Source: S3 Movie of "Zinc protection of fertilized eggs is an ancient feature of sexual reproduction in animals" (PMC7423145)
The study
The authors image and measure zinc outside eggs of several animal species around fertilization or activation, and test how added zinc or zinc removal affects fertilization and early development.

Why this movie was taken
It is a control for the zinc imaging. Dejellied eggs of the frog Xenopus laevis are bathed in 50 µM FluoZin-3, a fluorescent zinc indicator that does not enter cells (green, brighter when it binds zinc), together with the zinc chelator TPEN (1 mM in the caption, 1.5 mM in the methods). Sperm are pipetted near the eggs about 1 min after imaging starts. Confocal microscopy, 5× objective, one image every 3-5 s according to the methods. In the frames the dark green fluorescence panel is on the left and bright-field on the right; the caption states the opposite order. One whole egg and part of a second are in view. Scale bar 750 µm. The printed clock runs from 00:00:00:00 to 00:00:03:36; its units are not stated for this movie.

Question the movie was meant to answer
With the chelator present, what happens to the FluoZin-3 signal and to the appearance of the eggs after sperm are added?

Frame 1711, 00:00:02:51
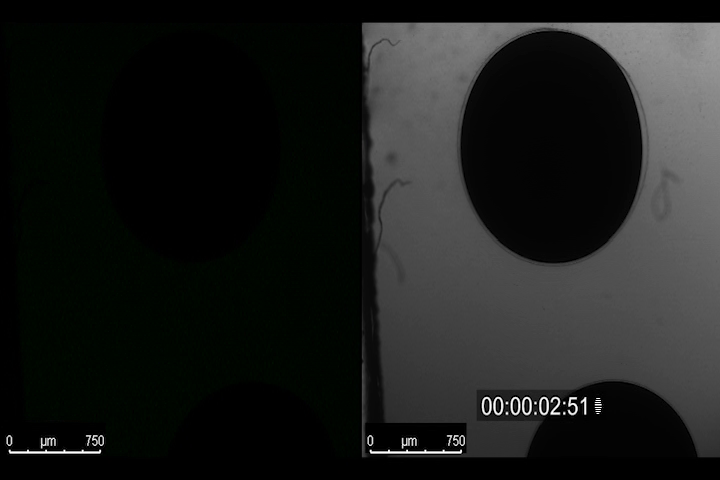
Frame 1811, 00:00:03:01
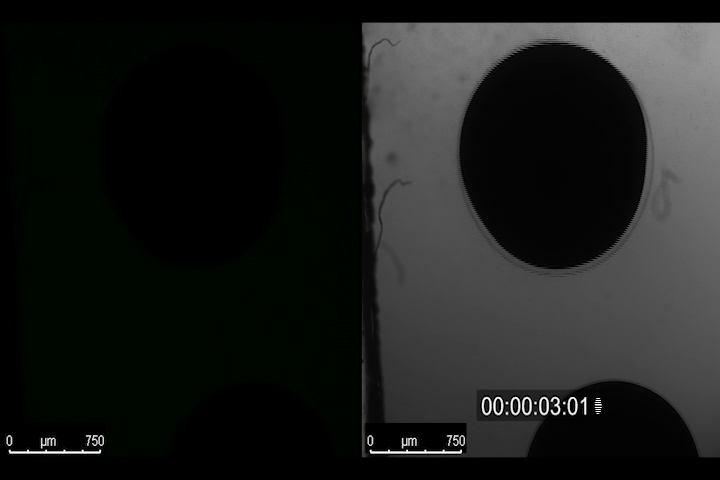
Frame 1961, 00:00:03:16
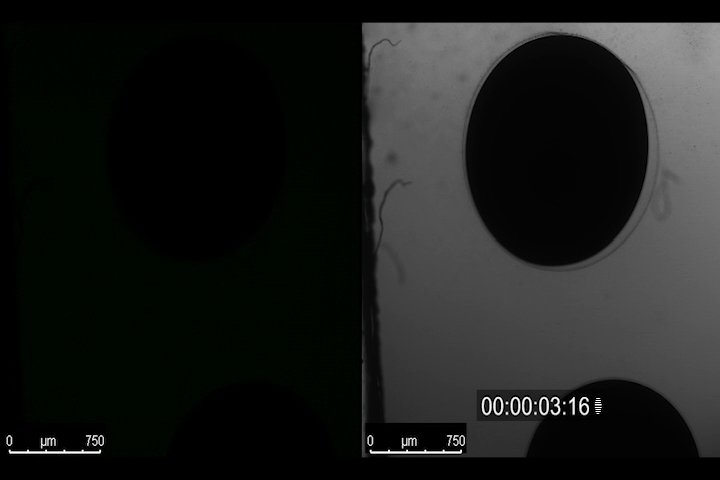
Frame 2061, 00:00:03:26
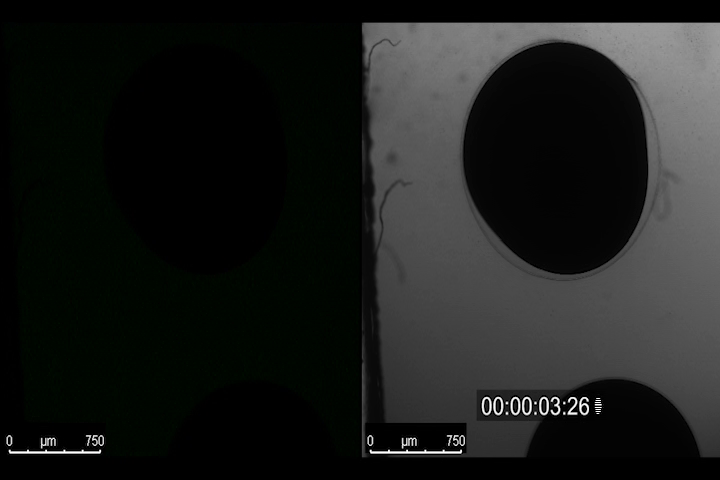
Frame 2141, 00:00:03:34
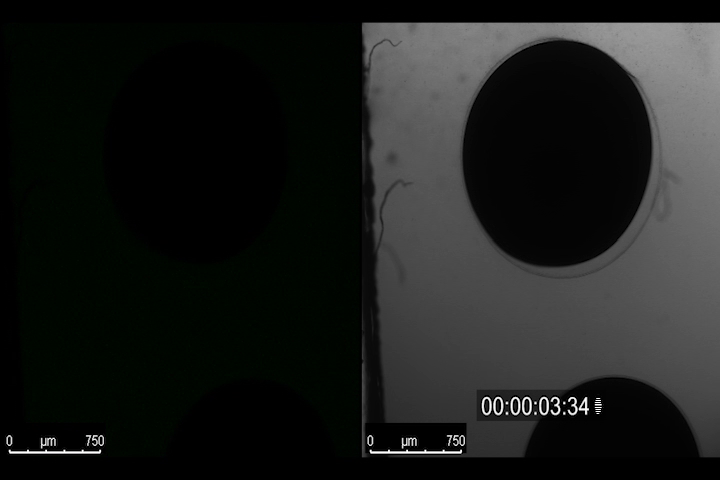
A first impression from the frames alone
Paired bands of flattening sweep the egg twice in the same direction. Seen: flattened stretches form on both upper flanks and descend to the lower end by about 03:16. A second set appears from about 03:18 and fades near the lower end by about 03:33. The lower flank becomes almost dented at about 03:21 and is still very straight at 03:30. Each stretch rounds up again behind the band. Rolling in the image plane would carry features the same way round on both flanks, so it explains this poorly. Inference: a ring of cortical tension travels along one axis, perhaps pushing cytoplasm ahead of it. The common direction suggests a fixed origin near the upper margin, where the envelope lift was first seen; this could be a pole, a sperm entry site or a damage site. The egg's opacity hides the animal-vegetal axis.

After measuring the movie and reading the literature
Repeated flattening waves sweep a newly activated frog egg
In one frog egg fertilized with a zinc chelator, bands of flattening started near the activation side and swept down both sides of the cell twice; in the same paper's normal fertilization movie, weaker outgoing bands are measurable in two eggs and clearly repeat in one.

What is untested comes first: the movies show outlines only, so neither the force nor the trigger behind these waves was measured, and there is no egg filmed in TPEN without sperm.

In the one whole egg of this movie, after the envelope lifts, two flattened bands leave the upper margin and run down opposite flanks, moving in opposite angular directions; 212-276 video frames later a second set follows. The left band goes from -53° to about -170° both times. The right side is less tidy: a fast band reaches the lower flank, weakly at first and strongly later, while a deeper one stalls near 110-120°. Curvature falls to a third of a circle's, far above noise, and rebounds behind the band. The egg turns narrow and long twice. A wider re-trace that includes the egg's top gave the same numbers.

Opposite motion on the flanks excludes rolling in the image plane. A rigid tilting ring could not cross the equator in silhouette, though a more complex tilting shape is not strictly excluded. Sagging may add to the egg's cyclic shift. A travelling band of cortical contraction remains the simplest account, by inference.

In S1, fertilized without chelator, curvature bands run outward on both flanks in 2 of 2 eggs. A convex band goes first, while the zinc front is visible; flat bands follow. In 1 of the 2 eggs a second flat band repeats the path 77-79 s later, at 7-16 times the noise. Evidence against a simple match: these bands are about a third as strong, closer in time, and missing at several angles tested. Two ionomycin eggs in S2 show no repeats in a short film. So TPEN is not needed for weak bands, but the large S3 waves may still owe their size to TPEN, swelling (projected area +10 to +14%), overactivation or polyspermy.

The printed clock is probably not real seconds. Images change about every five video frames; at 3-5 s per image, in runs of up to 25 min, the interval is about 2-3 min, at most 4.6 min. Debris near frame 890 suggests a second sperm addition, with activation afterwards.

The source paper reports envelope lifting and cortical contraction; the text passages, Fig 1 and S1 Fig examined do not describe or plot these waves. The nearest paper opened is on starfish oocytes, where a myosin-driven flattened band crosses the cell; a pigment contraction wave is known in Xenopus. What is left as new is rapid repetition soon after frog egg activation, in very few eggs and with older literature unread. I score it a new case of a known kind. A direct test: surface pigment plus a calcium indicator for 20 min after sperm, with and without TPEN.

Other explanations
1. In-plane rolling (<3%): would give the same angular direction on both flanks; measured slopes are opposite, and a mark on the envelope stays put.
2. Rigid out-of-plane tilt (about 8%): by geometry a rigid off-centre ring cannot carry its silhouette marks across the equator, and the left band goes from -53° to about -170°. A more complex solid, and the stalled right band, are not strictly excluded.
3. Gravity-driven rotation or sagging after envelope lift (about 12% as sole cause): the egg centre does move cyclically by about 13 px, so it may contribute; it does not predict repeated same-way bands.
4. TPEN toxicity, overactivation or polyspermy (about 30% as the reason for the large size): projected area is +10% at frame 1601 and +13.6% at 2161. S1 shows TPEN is not needed for the weak bands only.
5. Cell-cycle surface contraction waves (<5%): established knowledge puts them once per cycle, tens of minutes apart.
6. Image artefact (<2%): tears and misordered frames only at about 81-89 and 885-893; clipping of the egg top was checked and excluded.
7. In S1 only, optical effects of the lifting envelope on the outline could add to the small bands (not excluded).

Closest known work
NEAREST OPENED: PMC5636809 (passages), starfish oocyte. A flattened band travels pole to pole, shown by curvature kymograph, caused by myosin II contraction following a cdk1 gradient; 7 ± 1.5 min. Same: a travelling flattened band. Left as new: a frog egg, within minutes of activation, with repeats minutes apart (2 sweeps in 1 TPEN egg; 2 weak bands in 1 of 2 normal eggs).
PMC4227238 (opened), Xenopus review: calcium-triggered cortical contraction and an animal-to-vegetal pigment contraction wave tied to MPF loss; no rapid repeats in the passages read.
PMC11121189 and PMC12071386 (opened), overactivated Xenopus eggs: irreversible cortical contraction and swelling; no repeated travelling bands in the passages read.
PMC13669407 (opened), X. laevis zinc: single zinc wave; sperm added repeatedly at 10-min intervals in one assay; no shape waves found.
Abstract only: PMC6264906 (starfish flows), PMC9206115 (Rho/F-actin excitability in frog and starfish).
Older Xenopus activation- and post-fertilization-wave papers could not be opened, so priority is untested.

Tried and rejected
Second S3 egg as a measured control: arc fit contaminated by the clock box. Cross-correlation period (232 frames, r 0.59): biased by stationary structure. Automatic envelope-line detection works only once the gap is about 3 px, so it cannot date first lifting or fix the origin. First S1/S2 kymographs without baseline subtraction unusable; redone in checks. Masked cut edge of the lower S1 egg (beyond about -95° and +50°); whole-range late sd there (0.506) is an edge artefact. In S1, flat troughs just before and after the convex band (e.g. -60° at 233 and 279 s) were not counted, since they may be its flanks. The direction test includes the convex band, so it proves outgoing motion, not flat-band repetition. FluoZin-3 not used as evidence: whole panel drifts from 2.8 to 4.0 grey levels.

